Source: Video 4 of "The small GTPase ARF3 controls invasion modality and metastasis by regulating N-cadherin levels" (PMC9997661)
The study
The authors deplete or overexpress ARF GTPases and their partners in PC3 human prostate cancer cells, and use live imaging and machine learning to test how this affects cell shape, migration and invasion in 2D and 3D culture.

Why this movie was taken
It is an example from the 3D invasion assay. Cells were plated as a monolayer on a thin coat of extracellular matrix (Growth Factor Reduced Matrigel), wounded with a wound-making tool, washed, and overlaid with 25% Matrigel. The experiment compares cells expressing mNeonGreen alone with cells expressing mNeonGreen-tagged ARF3, both with a scrambled control shRNA. The caption does not say which is shown; ARF3-mNeonGreen is likely but not certain. Single panel, phase contrast only, so no fluorescent marker is visible. IncuCyte, 10x objective, one frame per hour for 56 h by the caption (the file has 60 frames, so exact timing is slightly unsure). No printed clock or scale bar.

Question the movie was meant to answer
How do cells at the wound edges move into the matrix-covered gap, singly or in groups, and in what arrangement?

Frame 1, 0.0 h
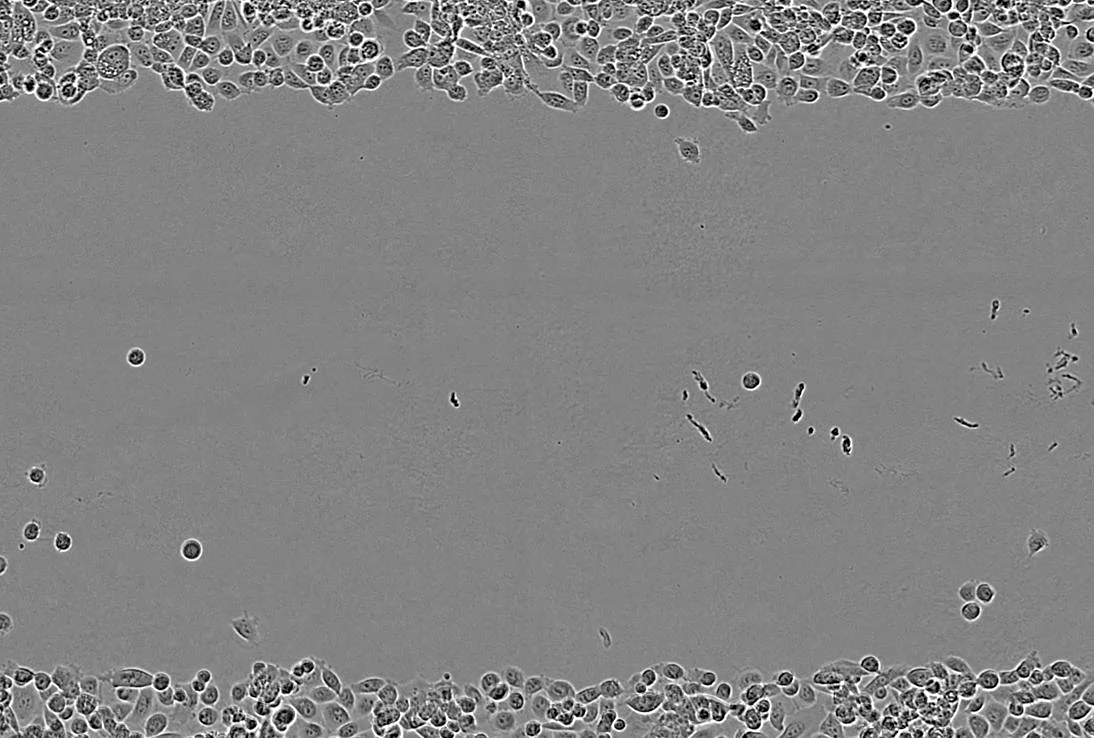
PC3 prostate cancer cells form two facing sheets on a thin Matrigel coat, and the 25% Matrigel overlay makes the gap between them a matrix they must invade rather than an open surface to crawl over. To advance, an edge cell has to extend actin-driven protrusions, grip matrix through integrins, pull its body forward and squeeze through or locally remodel the gel. Whether its neighbours follow depends on how well cadherin junctions hold under that pull. PC3 cells are known to express N-cadherin, and ARF GTPases, which control membrane traffic and actin, could shift this balance by changing how adhesion proteins are delivered or recycled. The assay therefore asks whether cells leave singly, in chains or as broad groups.

Invasion has not yet begun. Both fronts are nearly straight, and most border cells are rounded or compact, with no multicellular strands entering the gap; some of the rounding is probably a response to wounding and washing. Behind them the sheets are crowded, with more spread, polygonal cells between rounded clumps. The few isolated cells in the gap, mostly round but some with short spikes, were probably left or displaced by wounding, so they should not be counted as invaders.

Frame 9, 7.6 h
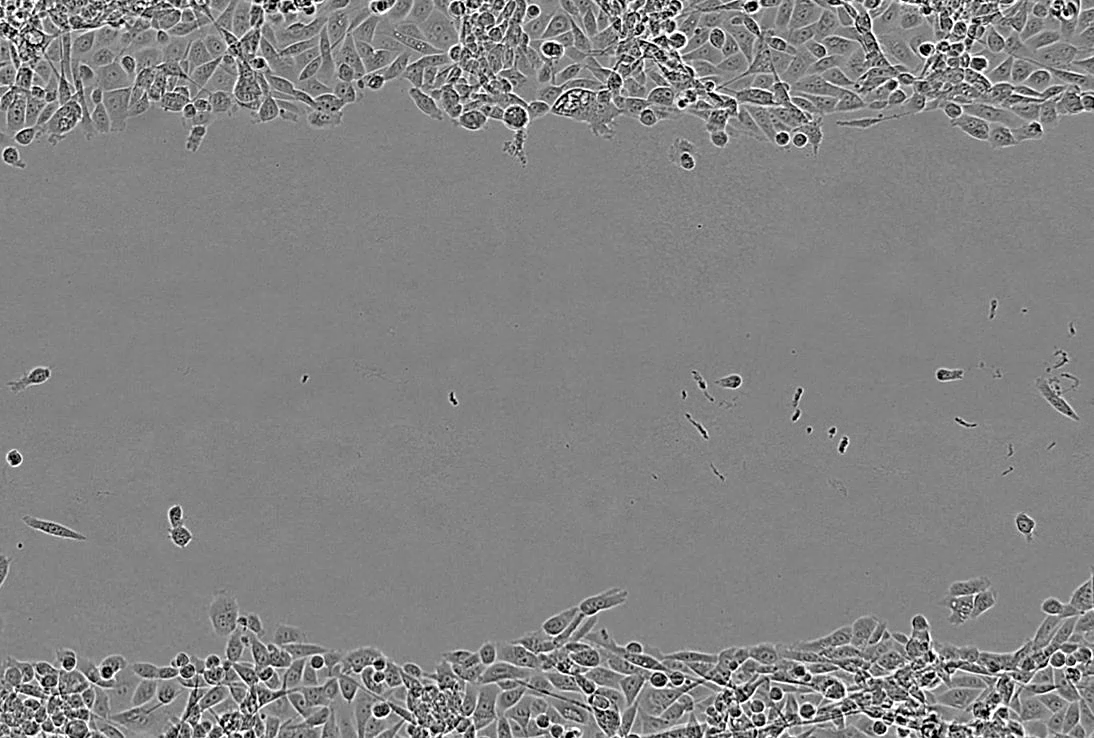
The border cells have recovered from wounding and are starting to invade. Over the first 3 to 5 h they mainly flatten and elongate, probably by rebuilding integrin adhesions and actin protrusions. Net advance is still only about a cell length or two, and both fronts have become uneven. On the lower front a spindle-shaped cell reaches into the matrix by 6.6 h, and by 7.6 h it heads a short strand of elongated cells joined to the sheet. Near one end, border cells reach toward a stranded cell and meet it by 3.8 h. A large flat cell, probably that recruit, then stands at their front; it lies clear of the sheet at 5.7 h and has neighbours alongside again by 6.6 h. Leaders may pull followers through junctions, but a front cell can also be a recruit, and its links can open and re-form within an hour or two.

The stranded cells are alive: several elongate and move. One round cell becomes a pair by 0.9 h, probably by division, so some early rounding was likely mitotic. Another elongates and travels before resolving into two by 4.7 h, which could be late separation of daughters. The second pair separates, while a three-cell cluster stays together, so cohesion varies.

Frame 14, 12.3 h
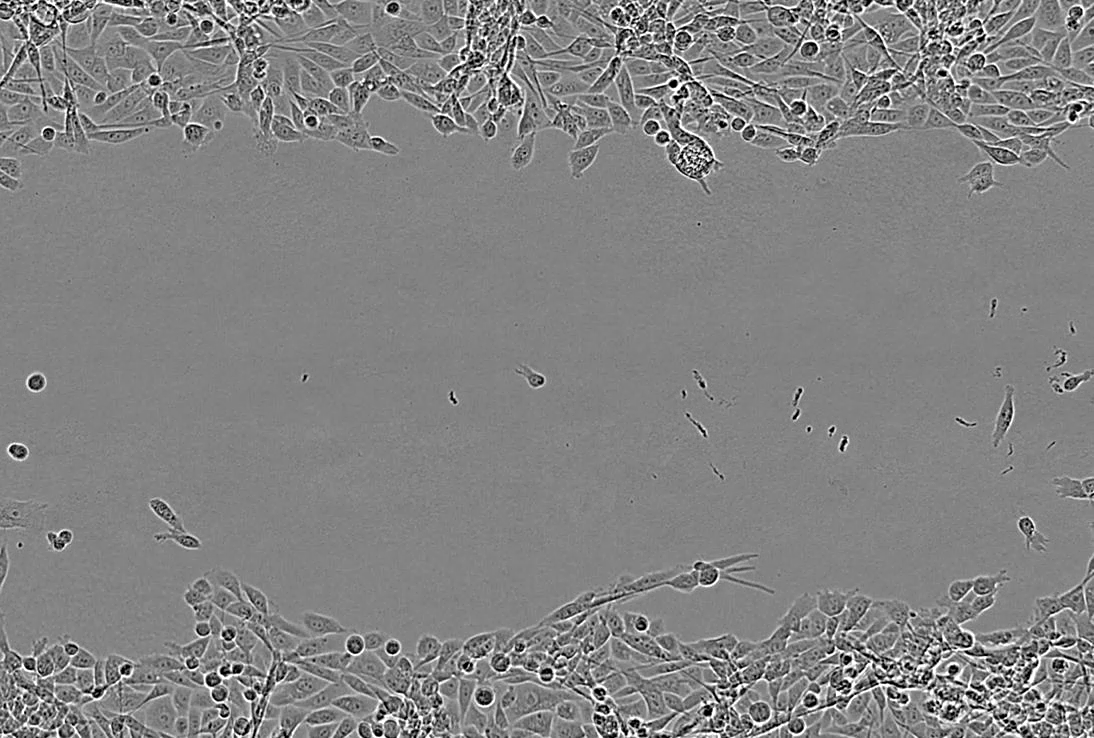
The lower sheet now invades mainly as joined groups, in two arrangements. The spindle-led strand lengthens into a narrow chain, running obliquely rather than straight across the gap. Its leader reaches ahead with long, thin prongs, probably actin-rich protrusions probing and gripping matrix. A cell in the chain rounds at 9.5 h and is a pair at 10.4 h, almost certainly by division, and in that same frame the leading cells stand apart from their followers; by 11.4 h the chain is continuous again. A dividing follower may briefly weaken the link. Contact is therefore not needed at every moment: followers may reconnect junctions, or simply use the leader's path. Near the sheet's other end, the large flat front cell's neighbours form a broader bulge. Elsewhere the advancing sheet reaches the stranded three-cell cluster, so part of that apparent gain is recruitment.

The upper front advances less, with elongated cells and a large granular body at its edge.

One stranded cell travels several cell lengths along mid-gap, faster than the sheets, suggesting that the matrix alone does not set their pace. Another rounds at 9.5 h and is two cells by 10.4 h, so division continues during invasion.

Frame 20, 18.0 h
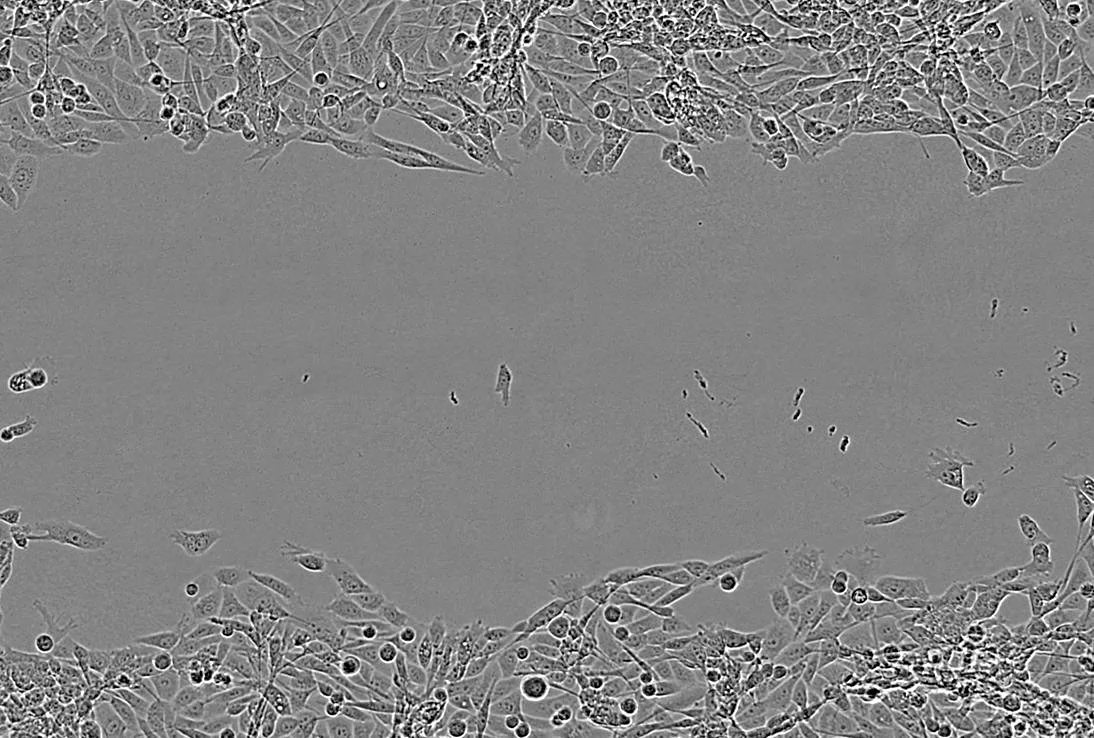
The lower sheet keeps invading as chains, but each chain now advances in fits. The first chain's tip gains almost nothing. Its leading cells fan apart by 15.2 h; one spindle cell is clear of the chain at 16.1 h, and a cell beside the tip is round at 17.1 h, probably the same one. Followers meanwhile catch up and fill in behind, so the narrow strand broadens at its base. Leadership therefore seems temporary. From about 15 h a second chain of elongated cells grows obliquely farther along this sheet, while spindle cells at the upper front line up almost parallel to its edge. Neighbour contact probably steers them as much as the open matrix.

Division complicates the count: a stranded spindle cell rounds at 14.2 h, divides by about 16 h, and one daughter elongates and leaves. The mid-gap wanderer also rounds at 16.1 h but respreads as one cell, so rounding alone does not prove mitosis. Near one end, edge cells join another stranded cell, so recruitment continues.

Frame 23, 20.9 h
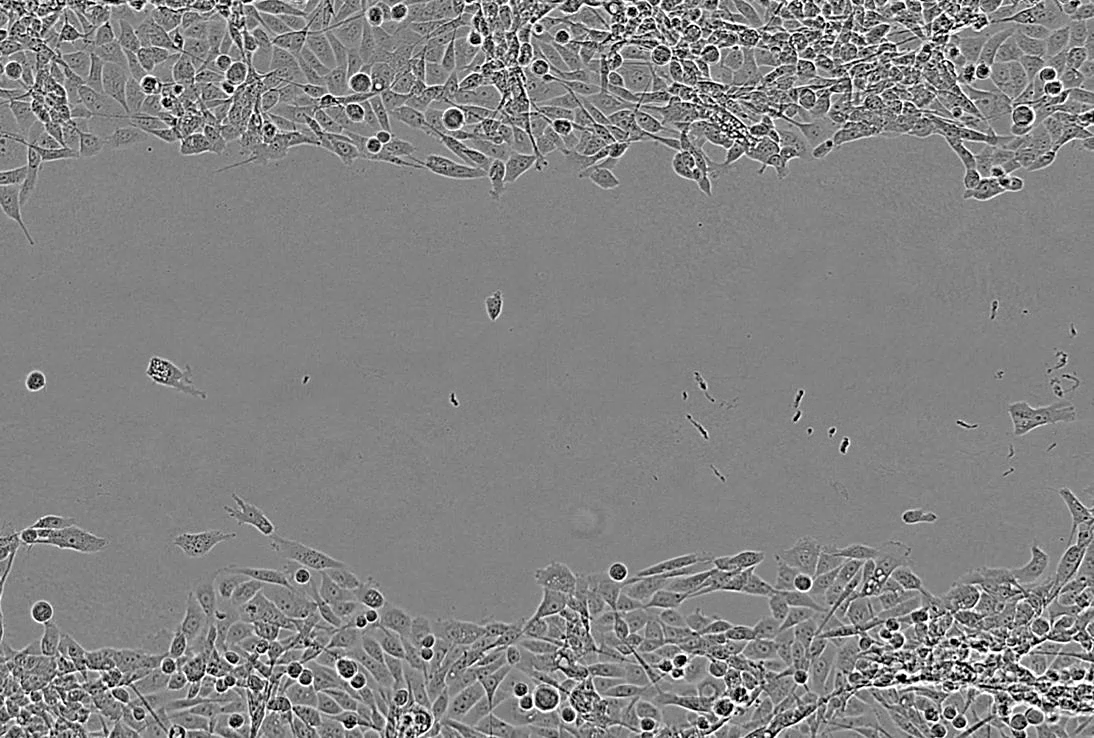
The lower sheet is now consolidating sideways more than pushing forward. The first chain's tip again gains almost nothing. The round cell beside it appears to respread by 19.0 h, filling the space toward the neighbouring bulge, and by 20.9 h chain and bulge join, enclosing a shrinking cell-free pocket. Chains may thus become scaffolds for broader collective invasion. The second chain still pushes out: its forked leader elongates until it is barely linked to its follower, or just detached.

Contact does not always recruit. A stranded spindle cell reaches the bulge by 19.9 h but lies clear of it an hour later, a turn-back that resembles contact inhibition of locomotion. Another stranded cell drops its round partner, which edge cells contact at 19.0 h, and travels away behind a broad, probably actin-driven lamella. A vacuole-rich cell likewise leaves its round neighbour, while the mid-gap wanderer heads toward the upper front, which gains only short local protrusions.

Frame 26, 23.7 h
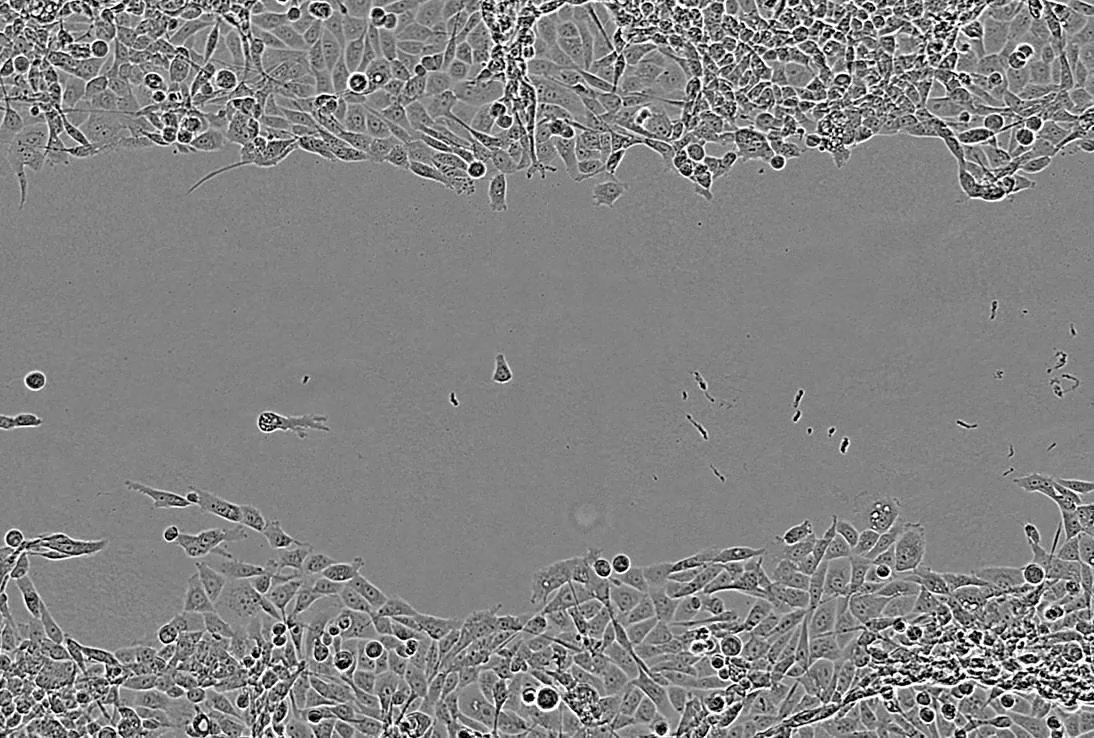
The lower sheet resumes invading, and it does so by changing its leaders. In the bulge, a vacuole-rich cell that sat behind the border reaches it by 21.8 h and projects into the matrix by 23.7 h, so position at the front is not fixed and internal vacuoles do not prevent migration. The pocket between bulge and first chain keeps narrowing.

The second chain's leader is rejoined by elongated followers by 22.8 h, but the chain extends mostly along the gap, gaining little depth. Near that end, a once-round cell elongates and helps link the sheet to an outlying cluster in a third chain. A cell apparently released from this cluster reaches a stranded spindle cell, so groups also exchange members.

The spindle cell outside the bulge travels along the front and apparently joins the sheet farther on, so its earlier turn-back only delayed recruitment. The mid-gap wanderer reverses away from the upper front, then stalls, whereas the stranded vacuole-rich cell migrates steadily with its vacuoles at the rear, showing stable polarity. The upper front barely advances.

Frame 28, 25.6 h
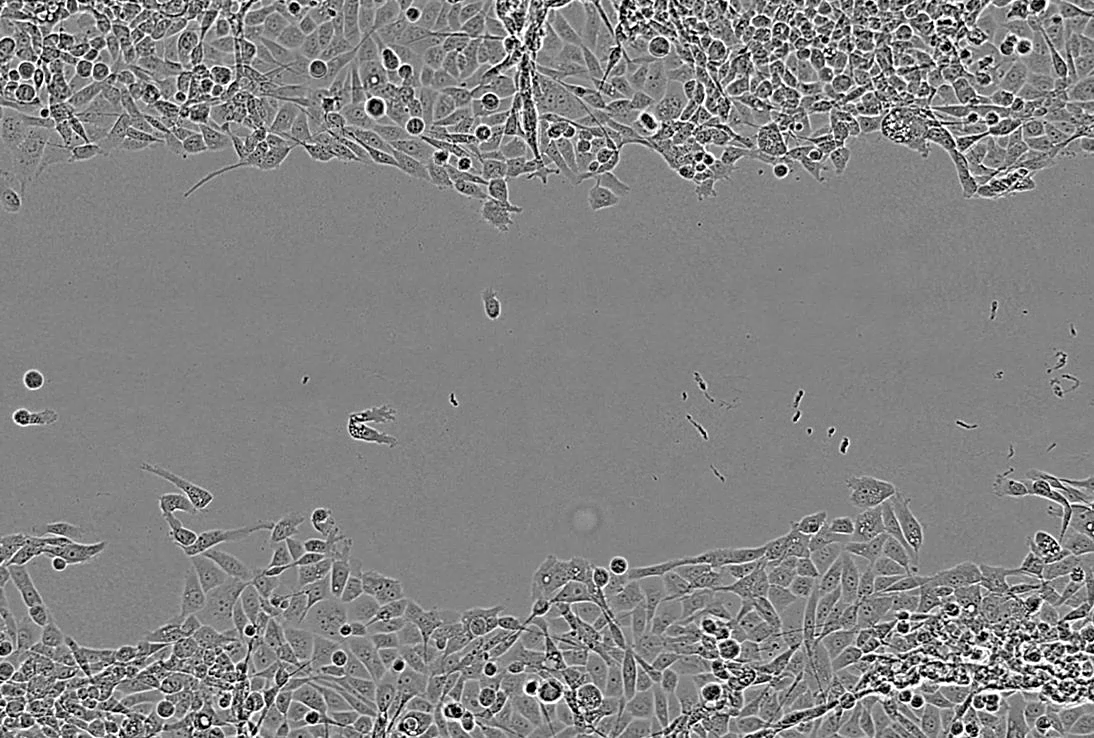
Invasion of the lower sheet continues through unstable leadership and links. In the bulge, the vacuole-rich cell led only briefly: by 24.7 h a large, flat cell stands beside it, and by 25.6 h this neighbour, apparently, leads with a broad, ruffled edge while vacuole-rich cells lie just behind. Front cells probably compete for matrix contact, so the role passes between neighbours without the group breaking up.

The second chain does break: its two front cells separate from their followers by 24.7 h. An hour later, elongated cells there contact another part of the sheet, while followers merge into a ragged lobe. The chain is thus rearranged, with little net gain.

The upper front now contributes, as a cell just ahead of it gains followers and spreads a ruffled edge by 25.6 h. The mid-gap wanderer turns again and moves steadily toward this front. The stranded vacuole-rich cell keeps its polarity while its lamella splits into two prongs, suggesting competing actin-driven protrusions.

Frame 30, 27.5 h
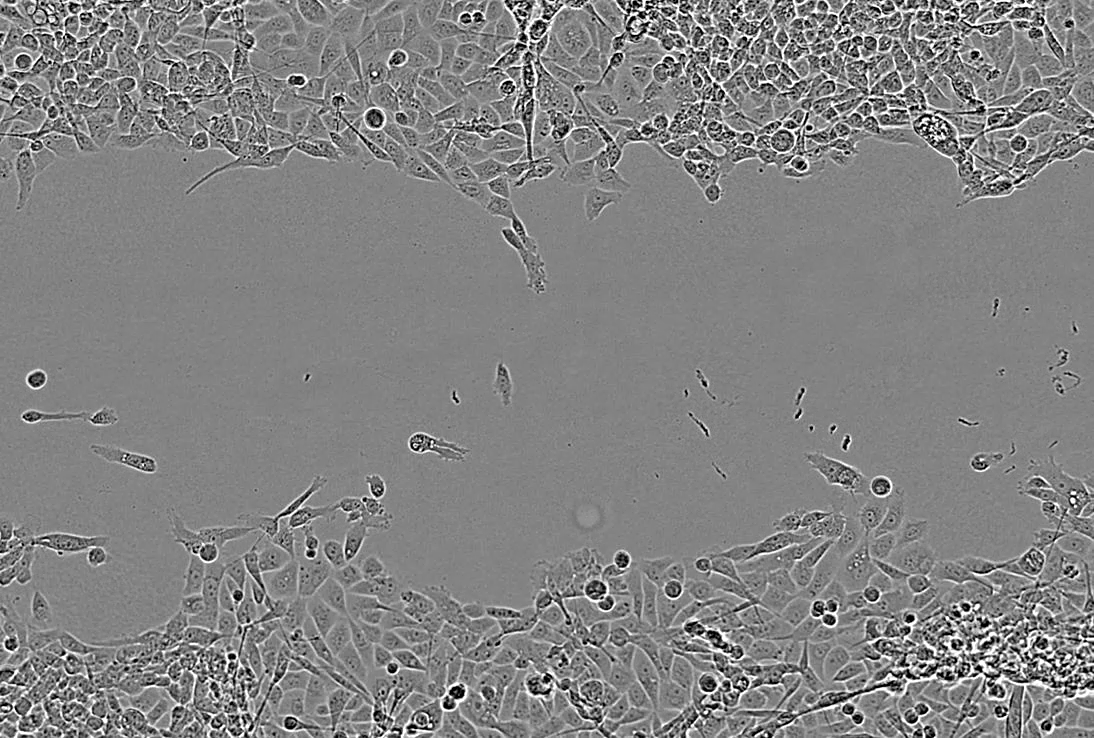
Both group and single-cell invasion are now evident. The upper front forms its first clear chain: the ruffled leader elongates and advances about two cell lengths, with followers strung in narrow file behind it. The mid-gap wanderer reverses and moves away as this chain approaches; contact is not seen, so its turn is probably independent.

From the lower sheet's broken second chain, a spindle cell pulls free by 26.6 h and keeps moving outward, while the cells behind it draw back. Release of tension on a weak junction could explain both. The third chain loses its link to the sheet by 27.5 h, leaving one of the linking cells alone between the two. In the bulge, the leader elongates and loses its broad link to the group, while a vacuole-rich neighbour at its rear appears to round up, perhaps to divide. Beyond the bulge, at the sheet's opposite end, an outlying cell group releases a cell that then compacts, so detachment does not ensure invasion.

Behind the bulge, two rounded cells are replaced by a cluster of smaller ones, probably by division. The stranded vacuole-rich cell merges its prongs, moves on, then forks again.

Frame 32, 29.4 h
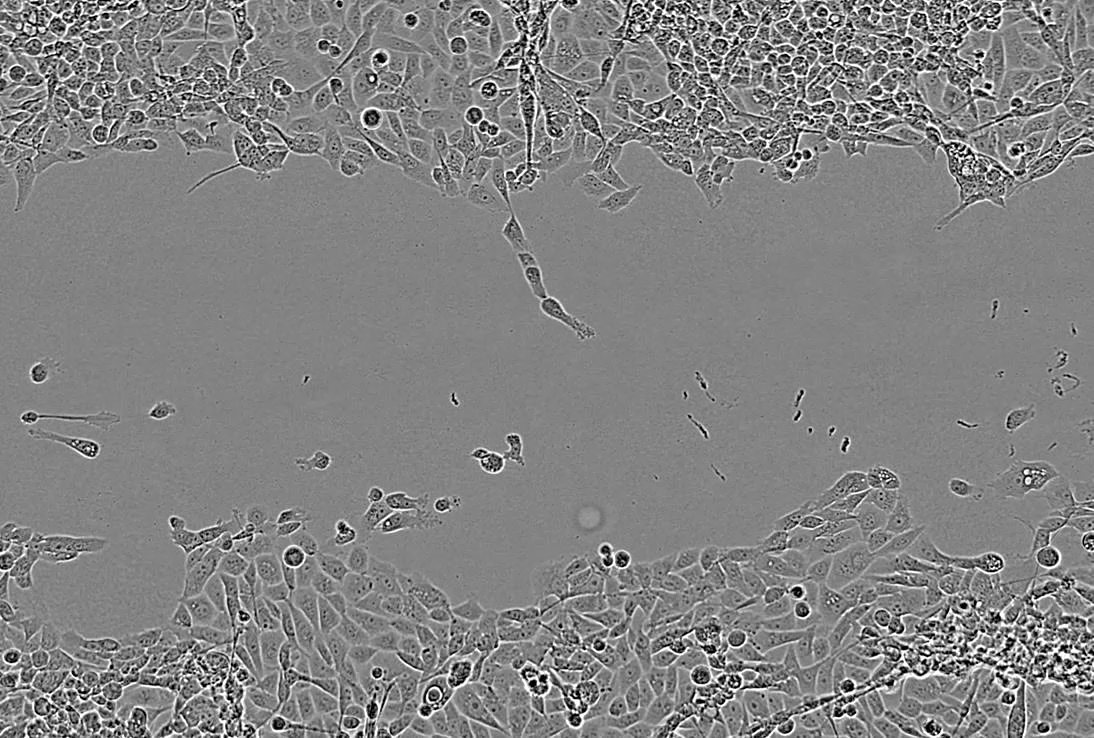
The upper front is now the most effective invader. Its chain gains about another two cell lengths as the leader probes ahead with a short, ragged tip and followers string out in single file behind, joined at narrow contacts. Strain on those links is probably high, yet they hold.

The lower sheet loses ground at its bulge: the leader shortens, draws back and is reabsorbed by 29.4 h. The round cell behind it is a pair at 28.5 h, one partner plainly vacuolated, and a vacuole-rich cell is again at the tip by 29.4 h. Vacuole-rich cells therefore probably divide at the invasive front. Elsewhere on this sheet, a small cluster from the ragged lobe nearly or fully detaches and one cell migrates off alone, so release can involve groups as well as singles. In the outlying group beyond the bulge, a large vacuole-rich cell spreads ahead while a gap opens between this group and its neighbours in the sheet. Two small cells now lie near where one compact cell was, possibly its daughters. The third chain, at the other end, remains cut off from the sheet.

In mid-gap the wanderer meets the stranded vacuole-rich cell, whose prongs vanish as it rounds by 29.4 h. This fits contact-induced collapse of polarity, though early mitotic rounding is possible.

